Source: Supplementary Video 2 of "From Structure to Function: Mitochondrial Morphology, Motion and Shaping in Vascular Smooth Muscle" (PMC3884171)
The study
A review, illustrated with the authors' own live imaging, of the shape, movement and remodelling of mitochondria in vascular smooth muscle cells, comparing cultured cells with native (freshly isolated or intact-tissue) cells and asking what these behaviours do for the cell.

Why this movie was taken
It is the image series behind part of a figure on how mitochondrial morphology may change over time. It shows a small cropped region of a living cell stained with MitoTracker Green, a fluorescent dye that labels mitochondria; the display is greyscale, with mitochondria bright on a dark background. It is a single panel with one channel, and no drug or genetic treatment is mentioned. The cell type is not stated for this movie; it is probably a cultured vascular smooth muscle cell, species not given. There are 210 frames of 110 by 65 pixels, playing at about 40 times real speed; the frame interval is not stated, and there is no printed clock or scale bar.

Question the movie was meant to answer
Do individual mitochondria change in shape, length, number or connection to one another over time, and if so, how and where?

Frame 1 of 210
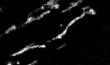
The cell, probably a cultured vascular smooth muscle cell, keeps its mitochondria as separate, remodellable units. In animal cells generally, mitofusins and OPA1 fuse the outer and inner membranes, Drp1 constricts and divides them, and kinesin and dynein pull them along microtubules; balancing these sets organelle length and lets contents mix or damaged parts be set apart. None of these proteins is labelled here: MitoTracker Green marks only the mitochondria, and its accumulation is a poor gauge of membrane potential. The movie asks whether individual organelles change length, shape, number or partners.

At the outset this region holds a mixed population, with long filaments, short rods and near-spherical dots. Most filaments run roughly parallel, probably following microtubules along the cell's axis. The longest mitochondrion curves across the field, forks at one end into a small loop beside a swollen, bright mass, and tapers at the other into a faint thread. That thread almost reaches the blunt tip of a neighbouring filament, so they could be recently divided, about to fuse, or joined by a tubule too thin or out of focus to see. Similar faint stretches separate the beaded mitochondria alongside. One still frame cannot distinguish these, so the tip-to-tip gap and the forked end are the places to watch.

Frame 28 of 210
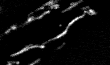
The long mitochondrion sends its thin end outward until it meets the neighbouring filament, while the rest of the organelle stays almost in place. The gap was small, and the thread closes it early, by about frame 8, then stays at the neighbour's blunt tip for the rest of the interval, so tip growth, not drift of the whole organelle, makes the contact. Over the same period the swelling at the thread's base flattens into a smooth shaft, as if membrane and matrix were being redistributed along the tubule. In other cells, the kinesin KIF5B pulls such thin tubules from mitochondria along microtubules (PMC7478960), which is probably what happens here.

Contact is not yet fusion: both organelles carry the same dye, so mixing cannot be seen, and the tips could simply overlap. Lasting continuity or shared movement would favour fusion.

A middle stretch of the shaft is thinner than its surroundings, as it was at the start, and remains continuous, so no division has occurred. At the forked end, the loop reshapes without clearly separating.

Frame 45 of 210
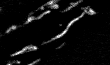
The contact does not last: the neighbouring mitochondrion draws back its near end while its far end stays put, and a clear gap reopens. At first the long mitochondrion's thread follows, lengthening a little as the neighbour's tip recedes. The link then fails at about frame 40, when the neighbour's withdrawal outpaces the thread. A second strand appears under the neighbour's near half as its tip recedes, leaving a short, thick body with a dim centre. The neighbour loses only about a tenth of its dye signal, so it has probably folded its near end back on itself, shortening its reach without shedding much membrane. Loss of motor pull at the tip, or a motor pulling it backward, could do this; neither is visible.

The brief shared movement suggests the tips were attached, but the split argues against stable fusion. Tethering without joining fits, as does the brief "kiss-and-run" fusion known from other cells (PMC3359327), and the dye cannot tell them apart.

The long mitochondrion's thin mid-shaft stretch fills out slightly but remains the thinnest part of the shaft, so material is shifting within the tubule rather than a division being completed.

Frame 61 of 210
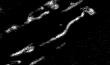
The neighbouring mitochondrion's side strand comes clear as its old tip stays curled. A faint strand already lay alongside the shaft at the start; now it stands out from the shoulder where the loop begins and lengthens slightly, in line with the straight shaft, so the organelle looks forked. This is probably an existing branch or underlying strand exposed by the curling, with a little tip extension, rather than a branch formed anew. Its narrowness and direction would also suit a motor pulling membrane out along the microtubule the shaft follows.

Beside it, the old end draws back a little further and its dim centre is now enclosed by a clearer strand. That strengthens the folding idea, though whether the curled end has fused to its own shaft is unresolved.

The long mitochondrion's thread creeps forward slightly, but a gap remains, so the two have not rejoined. At its far end, the swollen mass rounds into a ring-like shape, perhaps another curl, without clearly detaching. A separate filament near the neighbour advances its tip along its own axis, so movement here is local to individual organelles.

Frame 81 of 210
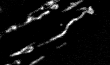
The long mitochondrion stays one organelle while its contents shift along it. The shaft thins beside the forked end, looking almost cut through late in the interval, then is continuous again by the end; the bend narrows too without parting. These dips probably reflect matrix and membrane sliding between beads, or slight focus changes, rather than completed division.

Its leading thread creeps a little further, and the neighbour's side branch also extends slightly, both staying thin. They approach without meeting, so thread growth brings back a chance of contact but no reconnection yet. The neighbour's curled end opens into a clearer oval around its dim centre, which supports a loop; whether that loop is closed by fusion remains unresolved.

At the forked end, the ring collapses into a compact mass while its side branch stretches out faintly. A small rod below the neighbour draws in its tail and rounds up, probably by retracting or curling, so elongation and shortening occur side by side in the same cell.

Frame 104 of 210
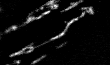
The long mitochondrion reaches its neighbour a second time, again by drawing out its thin end. The thread advances gradually, becoming finer and straighter, and at about frame 98 it touches the neighbour's curled end rather than the side branch, which lies alongside and has shortened slightly. The thick shaft barely shifts, so a taut tubule is probably being pulled from its tip by a motor, with little matrix following. Return to the same partner along the same line suggests a shared microtubule track. Fusion remains unproven; what matters is whether this contact outlasts the first.

Near the forked end, the shaft stays thin from about frame 90, and by the last frame it has fallen to about a quarter of the shaft's typical signal and is almost interrupted. Earlier dips here recovered, so this is a candidate division site, not a completed division. The side branch shortens beside the reshaping mass.

A small dot-like mitochondrion moves up to the shaft without clearly joining it. The separate filament below keeps advancing, and its rear end, until now cut off by the edge of the view, begins to come in, so at least part of its apparent growth was a whole organelle sliding into view.

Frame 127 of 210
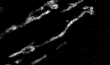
The long mitochondrion repairs its near-break, though not at once: the thinned stretch beside the forked end stays weak until about frame 117, then refills to its usual level in the second half of the interval, and the kink there straightens. That candidate division site was therefore another reversible constriction. Matrix and membrane probably slid back in, perhaps as tension straightened the tubule; a slight focus change could exaggerate the recovery.

At the other end, the thread still reaches the neighbour's curled end, and its base thickens into a gentler taper as the adjoining shaft dims, by more than the slight fading of the whole field. Contents are probably moving toward the drawn-out tubule. This contact has lasted at least about as long as the first did, which makes a stable link more plausible, but the faint junction still cannot prove fusion. The neighbour's loop stays put and its outline sharpens.

At the forked end, the mass opens into an upright strand, leaving the side branch as a short piece only faintly linked to it, a new possible fission site. The dot-like mitochondrion remains beside the shaft without merging. The small rounded rod puts out a thin tail on its other side, now pointing toward the neighbour's loop.

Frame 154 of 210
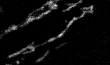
The long mitochondrion keeps its end-to-end continuity while it bends and its contents bunch up. Near the forked end, its shaft goes from gently curved to sharply kinked, mostly late in the interval, and thins again there at the end, so this stretch is probably slack or being pulled sideways by a local attachment rather than held under steady tension. Toward the thread, the even taper quickly gathers into a bead with a narrow neck behind it. The long-standing thin stretch in mid-shaft also begins to tighten steadily. Matrix is probably sliding into swellings at several places at once; none of the necks is a completed division.

The thread still reaches the neighbour's curled end, though faintly and unevenly. The persistence favours a link, but does not prove fusion.

At the forked end, the side branch lengthens and regains a clear link to the upright strand, so that possible fission site did not complete. An upper filament closes its gap to the mitochondrial cluster ahead, by contact or overlap.

The separate filament below travels along its axis, both ends advancing as it curves, consistent with motor transport. The small rounded rod stretches its tail further toward the neighbour's folded end; late on, the tail breaks up into a speck, with only a very faint thread linking speck and fold.

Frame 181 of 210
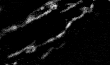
The long mitochondrion tightens the thin stretch in its mid-shaft into a narrow waist. This stretch has been the thinnest part of the shaft since the start, and it now narrows steadily through the interval, while matrix or membrane gathers into thick segments on either side. A faint bridge still joins them, so this is a candidate division site. Drp1 could be tightening it, but earlier dips along this shaft recovered without division.

Toward the neighbour, the neck behind the bead stays narrow, and the thread stays as faint as before, so the case for a durable connection rests on persistence alone. The neighbour's loop shows itself to be an open hook: the end of its lower strand separates from the shaft early in the interval, then draws in toward the bend, compacting the hook into a small, rounder curl while the shaft stays put. A loop sealed by fusion is therefore unlikely. The faint thread from the small rod to this strand disappears.

At the forked end, the upright strand shifts outward late, leaving only a dim link to the compacting side branch; separation is possible but unproven.

The separate filament below moves forward as a whole until its tip meets a faint rod ahead, consistent with motor transport bringing potential fusion partners together. Contact alone does not show that they fused.

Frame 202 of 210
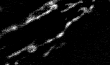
The long mitochondrion gathers its contents into a chain of beads but stays one organelle. The mid-shaft waist thins further and draws out into a fine bridge, while the segments beside it become slightly plumper and the neck toward the fork sharpens. The whole field brightens over this time, but the beads gain relative to the necks, so the redistribution is real. Several narrowings along one tubule suggest pearling, which in other cells can follow calcium entry, osmotic change or membrane tension and often reverses (PMC13627768). Drp1-driven division at the waist remains possible, but no lasting break is visible.

The neighbour's curl rounds into a nearly circular body and its centre partly fills, probably as the folded strand tightens. Its side branch fades and shortens. The thread still reaches the curl, though too faintly to prove fusion.

At the forked end, the upright strand regains a clearer link, so that possible separation did not complete, and the side branch extends a curved arm. Beyond it, another mitochondrial end enters the view. The separate filament draws its rear forward while its tip advances little; the rod ahead stays put, and the junction between them stays as dim as at first contact, so fusion is neither supported nor excluded.

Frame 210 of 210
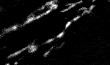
The long mitochondrion ends the recording as a beaded chain, with no division demonstrated. Its mid-shaft bridge drops to the detection limit more than once but returns each time and is present at the end, so the waist is a very thin tubule near the imaging limit. The beads hold their places while the necks between them stay narrow, so the pearled state persists but is not resolved: it could relax back or later divide.

The thread still reaches the neighbour's curl faintly, favouring a lasting link without proving fusion. The curl stays compact and nearly filled, brightening with the rest of the field rather than visibly packing further. Its side branch is visible again, so the earlier fading was at least partly weak signal rather than retraction. The separate filament's tip lies against the near end of the rod ahead, with a junction too dim to call joined or separate.

Over the movie, individual mitochondria clearly extend, retract, curl and bead, and side branches extend and shorten. Contact is made and lost, but neither completed fusion nor fission is established.

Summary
This probably cultured vascular smooth muscle cell keeps its mitochondria as separately mobile, deformable organelles. In animal cells generally, motors, fusion and fission proteins and membrane tension shape them; none is labelled here. Times are frame numbers because the interval is not stated. By about frame 8 the long mitochondrion had extended a thin tubule to its neighbour. As the neighbour drew back its near end and folded it, the thread first followed, then lost contact at about frame 40. The neighbour's side branch, a faint strand already present in frame 1, stood clear by frame 61. The thread reached the curled end at about frame 98, and the link persisted, faintly, to frame 210. The shaft beside the fork thinned and recovered (78–81, 104–127), whereas a stretch in mid-shaft, thin from the start, tightened steadily from about frame 130 as the shaft gathered into beads joined by fine necks. Meanwhile a separate filament travelled along its axis, while most neighbours stayed nearly in place.

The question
Partly answered. Shape and length clearly change: the thread extends (frames 1–8, 45–98), the neighbour retracts and folds (30–61), its hook compacts (156–192), and the long shaft beads (130–210). These changes occur mainly at tips, at the forked end and within the shaft, and differ between adjacent organelles. Apparent connections also change: contact is present from about 8, lost at about 40 and regained at about 98. Number and true continuity remain unresolved. No completed fusion or division is demonstrated, because a single dye cannot show mixing, fine bridges approach the detection limit, and some mitochondria run out of the cropped region.

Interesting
First, the late beads are fairly evenly spaced (frame 210), and the tightest waist forms where the shaft was always thin. This could be tension- or osmosis-driven pearling rather than Drp1-driven division. Illumination could contribute, although in fibroblasts light-induced pearling appeared with red dyes and not with MitoTracker Green (PMC11853634). Confidence is high for beading, low for cause. Vary light dose, image tagged Drp1, mitochondrial calcium and a membrane-potential dye, and follow recovery.

Second, the neighbour's folded end becomes a compact, nearly round body while its straight shaft persists (61, 181, 210). Around frames 156–168 its lower strand has a free end, so it was then an open hook, not a self-fused ring; the final body is probably a tightened coil, though local swelling could add to it. I am confident of the rounding and fairly confident of the hook. Three-dimensional super-resolution or correlative electron microscopy would test this.

Third, an upper filament, separated from a mitochondrial cluster in frame 1, closes the gap mainly between frames 97 and 161, and the junction is bright by about 193. This may be fusion, or only overlap; confidence is high for the contact and low for fusion. Photoactivating a matrix marker in one partner would test content sharing, there and at the threaded link.

